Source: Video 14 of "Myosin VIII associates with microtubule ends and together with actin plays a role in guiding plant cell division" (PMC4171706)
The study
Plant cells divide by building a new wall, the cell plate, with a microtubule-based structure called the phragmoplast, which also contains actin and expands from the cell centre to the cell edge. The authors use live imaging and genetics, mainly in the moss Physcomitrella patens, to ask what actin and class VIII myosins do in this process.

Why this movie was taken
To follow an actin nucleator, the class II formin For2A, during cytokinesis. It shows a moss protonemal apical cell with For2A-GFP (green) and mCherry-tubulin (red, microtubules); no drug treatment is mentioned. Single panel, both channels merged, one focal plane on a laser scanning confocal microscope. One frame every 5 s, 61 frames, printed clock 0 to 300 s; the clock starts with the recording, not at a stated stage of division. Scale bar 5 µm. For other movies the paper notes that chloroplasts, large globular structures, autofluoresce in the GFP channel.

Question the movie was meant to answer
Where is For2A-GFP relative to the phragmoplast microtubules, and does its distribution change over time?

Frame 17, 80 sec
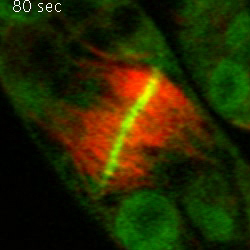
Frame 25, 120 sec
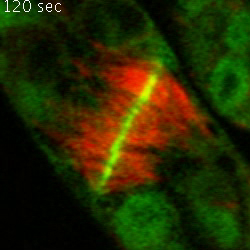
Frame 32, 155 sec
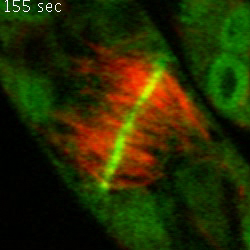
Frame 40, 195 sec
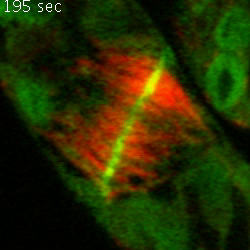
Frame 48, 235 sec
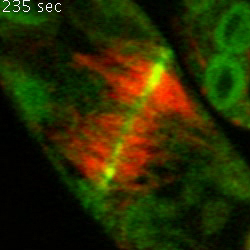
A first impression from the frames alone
For2A leaves the older plate midzone earlier and more completely than the adjacent microtubules. Seen: For2A-GFP is nearly even along the band until about 80 s, weakens in the middle from about 100 s, and falls fastest between about 150 and 200 s. Tubulin right beside the plate still looks substantial then and becomes patchy mainly after about 235 s. The upper segment stays bright, so uniform bleaching does not explain it. Known: the phragmoplast is generally dismantled in its interior while it grows at its rim. Inference: For2A release may be an early, separately controlled step of plate maturation, for instance through a change in membrane lipids or removal of membrane, rather than a result of microtubule loss.

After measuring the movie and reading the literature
Formin clears old cell plate more than microtubules
In the one filmed moss cell, a protein that starts actin filaments fades from the older middle of the new wall by about 70% while the microtubules beside it fade by about 40%, so in that cell the microtubule signal alone does not predict how much of the protein stays.

A dividing moss cell builds its new wall from the centre outward. The formin For2A, which starts actin filaments, lies along the phragmoplast midzone. The first reader proposed that For2A leaves the old plate earlier and more completely than adjacent microtubules.

The tests that would settle this cannot be run: there is no z-stack, no second For2A cell at this stage, and no overlap or lipid marker. The claim rests on 1 of 1 testable For2A cell.

"More completely" holds there. I traced the band in all 61 frames. Central For2A ends near 0.31 of its start, adjacent tubulin near 0.64, though the gap shrinks to almost nothing under extreme display assumptions. Comparing equal tubulin brightness avoids that problem: late For2A is 54 in the centre and 128-134 at the rims, and at the same place the centre drops from 141 to 76 over time. In the lower-middle stretch For2A falls while tubulin rises slightly. Rim For2A increases, so uniform bleaching is excluded.

"Earlier" came out against at onset. Tubulin on the plate crosses 85% at 90 s, For2A at 95 s and tubulin beside it at 120 s; the bootstrapped lag reaches zero. For2A pulls ahead only after about 150 s.

Why it leaves is untested. Clearing of midzone proteins as the phragmoplast turns from disc to ring is my preferred account, at about 0.5. Video 12 gives mixed support. Central Myo8A falls to 0.06-0.23 by 186 s with tubulin near half, and it is lower in the centre than at the rim for equal tubulin. But over time in the centre it follows tubulin along a single curve that reaches zero near 70 grey levels. That fits a haze offset as well as independent release, so I do not claim a shared release. The tubulin midline also shows no progressive loss of overlap. Membrane removal is unlikely: in one Video 9 cell FM4-64 stays high as tubulin falls, dipping only at the end.

The main threat is optical. Background red rises and total For2A falls during the movie. About 60 grey levels of unrelated red in the centre would be needed to remove the effect, and Video 12 suggests such an offset is possible.

Figure 9B displays the dimming; the paper says only that For2A remains on the edge. The nearest published result opened is Arabidopsis MAP65-3 and partners clearing the interior. What remains new is the moss formin and its shortfall relative to tubulin, in one cell. Two earlier formin papers could not be read. Z-stacks of For2A with an overlap marker, in several cells, would decide.

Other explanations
1. Optical or diffuse tubulin (about 0.2): out-of-focus or unpolymerised tubulin fills the centre, or drift moves the thin For2A sheet; processing may add to it. For: single plane, brightening rim and background, net For2A loss, and the roughly 70-level offset suggested by Video 12. Against: peak and integrated For2A agree; rims in the same frames keep For2A; late centre For2A (61 at tubulin 140-160) is below the early rim value at tubulin only 80-100 (68 and 81), so about 60 extra grey levels of unrelated red would be needed in the centre. Not tested; needs z-stacks.

2. For2A-specific release by lipid change, e.g. PI(3,5)P2 (about 0.15). For: the 2012 paper's title gives PI(3,5)P2 binding (citation; paper not readable); PI(4,5)P2 is patterned on Arabidopsis plates; For2A departs from tubulin over time where Myo8A does not. Against: no lipid sensor; different cells and microscopes.

3. For2A follows local microtubule amount only (about 0.12). Against: matched-tubulin results. For: both decline from about the same time, and rival 1 could hide a dependence.

4. Bulk loss of plate membrane (about 0.03). Against: in Video 9, 1 of 1 cell measured, two central FM4-64 stretches are at 209 and 207 at 903 s with tubulin at 0.48-0.62. For: FM4-64 then dips to 174 (about 0.83 of peak) at 1039 s.

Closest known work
Nearest opened: PMC11074315. Arabidopsis MAP65-3 leaves the interior at the disc-to-ring transition, is retained in aur1 aur2, and BUB3.1, Kinesin-12A and TRS120 behave similarly. Same: interior clearing of midzone proteins. Left as new: that a moss formin does this, and that in one cell it falls below what adjacent tubulin predicts.

PMC4171706 (source, opened): For2A stays at the edge, Myo8A becomes a ring; loss relative to tubulin not stated.

PMC10355833 (opened): PI(4,5)P2 depleted at the Arabidopsis leading zone; no formin imaging in passages read.

PMC2490694 (opened): tobacco actin is strongest at plate edges in late telophase; same direction, actin rather than nucleator.

PMC6982070 (opened): cites earlier work placing AtFH14 FH1-FH2 domains at the phragmoplast; no centre/edge timing in passages read.

PMC12058911 (opened): actin probes in BY-2 phragmoplasts; no formin timing in passages read.

PMC7987345 (opened): moss SABRE; no For2A localisation in passages read.

PMC3384418 (2012 For2A paper) unavailable; 2020 formin dynamics paper not found. Either may contain this.

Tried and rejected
Uniform bleaching: rejected, rim For2A rises. Saturation: minor. Band blurring: rejected. Lead in onset: not supported. For2A as a fixed function of tubulin brightness: rejected in this cell. Pure redistribution to the rim: disfavoured, total band For2A falls about 24%. Progressive overlap loss seen as a deepening tubulin midline: not found. Myo8A as clean support: withdrawn, since in the centre it follows tubulin over time. Video 13 as a repeat: too early. Not done: Video 12 LatB cell, Lifeact Video 15, measurement of Video 7.

